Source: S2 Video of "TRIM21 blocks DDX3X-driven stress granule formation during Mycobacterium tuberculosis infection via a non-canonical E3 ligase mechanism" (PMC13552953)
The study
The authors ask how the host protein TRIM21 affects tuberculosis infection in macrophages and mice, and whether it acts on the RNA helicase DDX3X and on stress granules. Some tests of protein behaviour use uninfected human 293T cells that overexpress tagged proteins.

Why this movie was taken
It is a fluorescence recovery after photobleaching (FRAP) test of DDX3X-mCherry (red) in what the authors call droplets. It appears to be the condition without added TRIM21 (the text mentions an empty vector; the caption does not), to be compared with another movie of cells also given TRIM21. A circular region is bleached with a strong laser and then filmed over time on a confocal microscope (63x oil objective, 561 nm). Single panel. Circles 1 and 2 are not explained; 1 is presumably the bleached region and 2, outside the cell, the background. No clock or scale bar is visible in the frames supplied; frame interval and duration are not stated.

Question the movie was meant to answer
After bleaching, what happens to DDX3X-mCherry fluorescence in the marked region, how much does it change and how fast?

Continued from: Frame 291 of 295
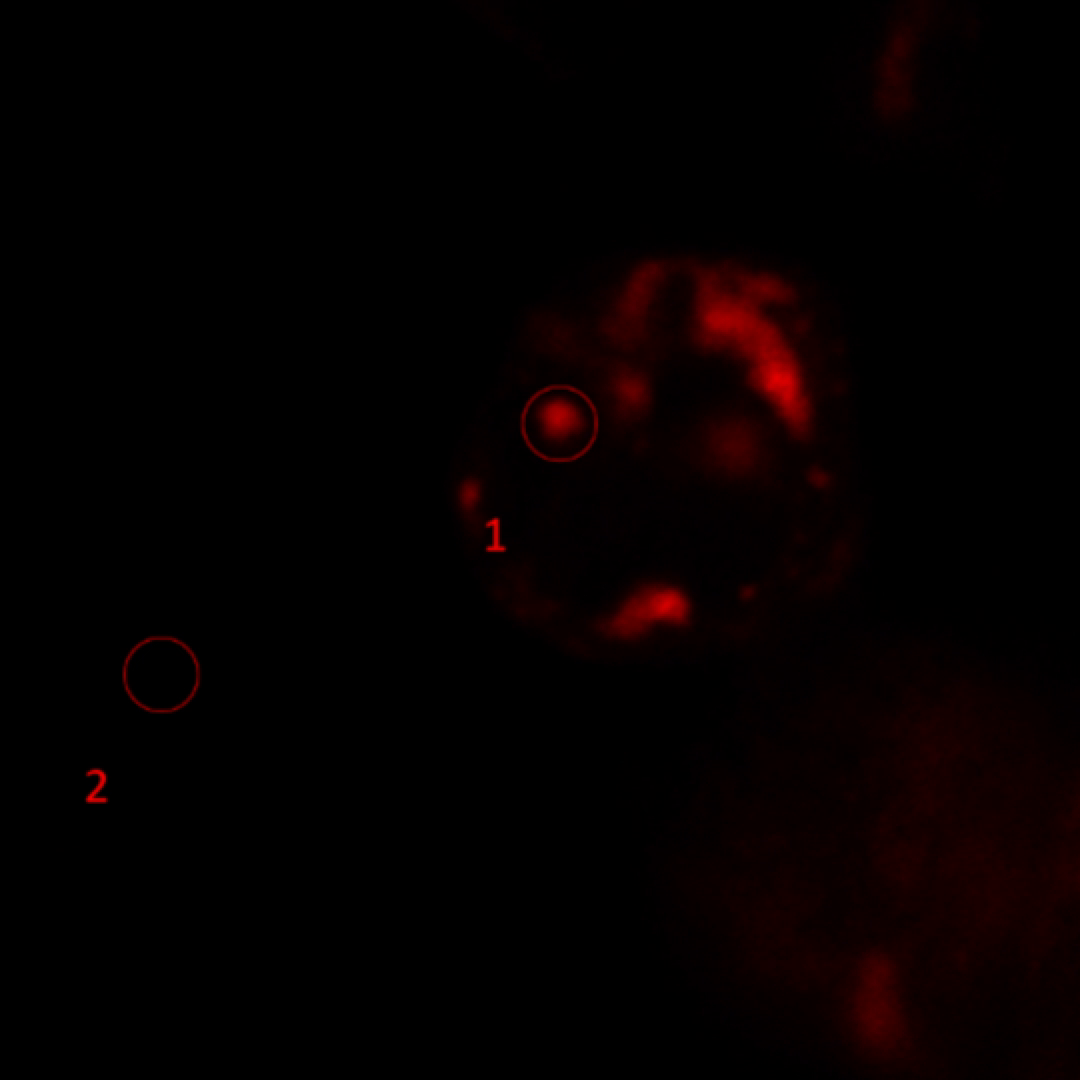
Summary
DDX3X-mCherry, overexpressed in what is probably an uninfected 293T cell, concentrates into separate bodies with little visible dilute pool between them. The bleach, between frames 5 and 6, removes about 79% of the circled body's signal and only about 6% of the cell's in-plane total; the larger assemblies keep theirs. Fluorescence returns at the same site and in the same teardrop form, fastest at first and then slowly, with a pause between frames 106 and 131, a renewed rise to frame 161 and near-flattening after about frame 276. The likely process is that unbleached DDX3X enters from the cytoplasm and replaces darkened molecules in a persisting body.

The rest of the target cell stays within about 6% of its starting signal, so neither imaging bleaching nor a general focus change explains the curve, although small focus shifts probably shape its pauses and steps. The larger assemblies stay irregular, shifting slightly, with no visible fusion.

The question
The movie answers how much, but not how fast in seconds. Signal in the marked region falls to 21% of its starting value and ends at 81%, so about 76% of the lost fluorescence returns. About 25% of the loss is back by frame 26, 40% by frame 51, half by about frame 86 and two thirds by frame 161. Half of the final recovery is reached about 40 frames after the bleach. The file shows 59 distinct images, each held for five frames, so that is about eight imaging intervals; the interval itself is not given. Most DDX3X in this body is therefore probably mobile, and the mobile share could be larger because the curve has barely levelled off. The bleach removed too little of the cell's DDX3X for pool loss alone to explain the missing quarter, unless most other bodies do not exchange.

In the companion movie with the TRIM21 plasmid, the circled body falls to 33% and regains only about 30% of its loss over nearly the same number of images. This pair is consistent with less mobile DDX3X when TRIM21 is added, but it is one body per condition, in cells of different appearance and with different bleach depth. A TRIM21 effect needs replicates.

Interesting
First, recovery is not a single exponential: adding a slow component to the fit halves the residual error. This could reflect weakly and tightly bound DDX3X, or a sparse dilute pool limiting supply. My confidence in the slow rise is high, in its cause low. In arsenite-treated cells elsewhere, stress-granule G3BP1 and TIA1 exchange almost completely with half-lives of 2 to 3 seconds, while IGF2BP1, YB1 and HuR have 60 to 70% immobile fractions (PMC4344486), so binding class matters. Half-body bleaching and RNA-binding mutants would help separate the two explanations for DDX3X.

Second, mCherry could in principle recover without exchange, since photoswitching can inflate FRAP curves (PMC4169462). The companion body, with the same tag, regained only about 30%, so spontaneous recovery is unlikely to supply most of the return here if bleach conditions were similar. Bleaching a whole fixed cell would settle this.

Third, the circled body becomes rounder after its return, and the haze linking it to the small neighbour thins by more than half over the movie as the two move slightly apart, while the curved mass and wedge stay irregular. Material state may differ between bodies in one cell, but focus or movement could also produce the rounding and thinning. Bleaching both types with z-stacks, alongside organelle and stress-granule markers, would test this.

Fourth, the target cell shows almost no dilute DDX3X, whereas its neighbour keeps a faint diffuse pool around one elongated body. In other 293T cells, wild-type DDX3X at near-endogenous levels stays diffuse without stress (PMC4867597), so high expression, stress or poor cell health could drive the partitioning here. The cause is a guess; titrated expression with viability and stress-granule markers would test it.

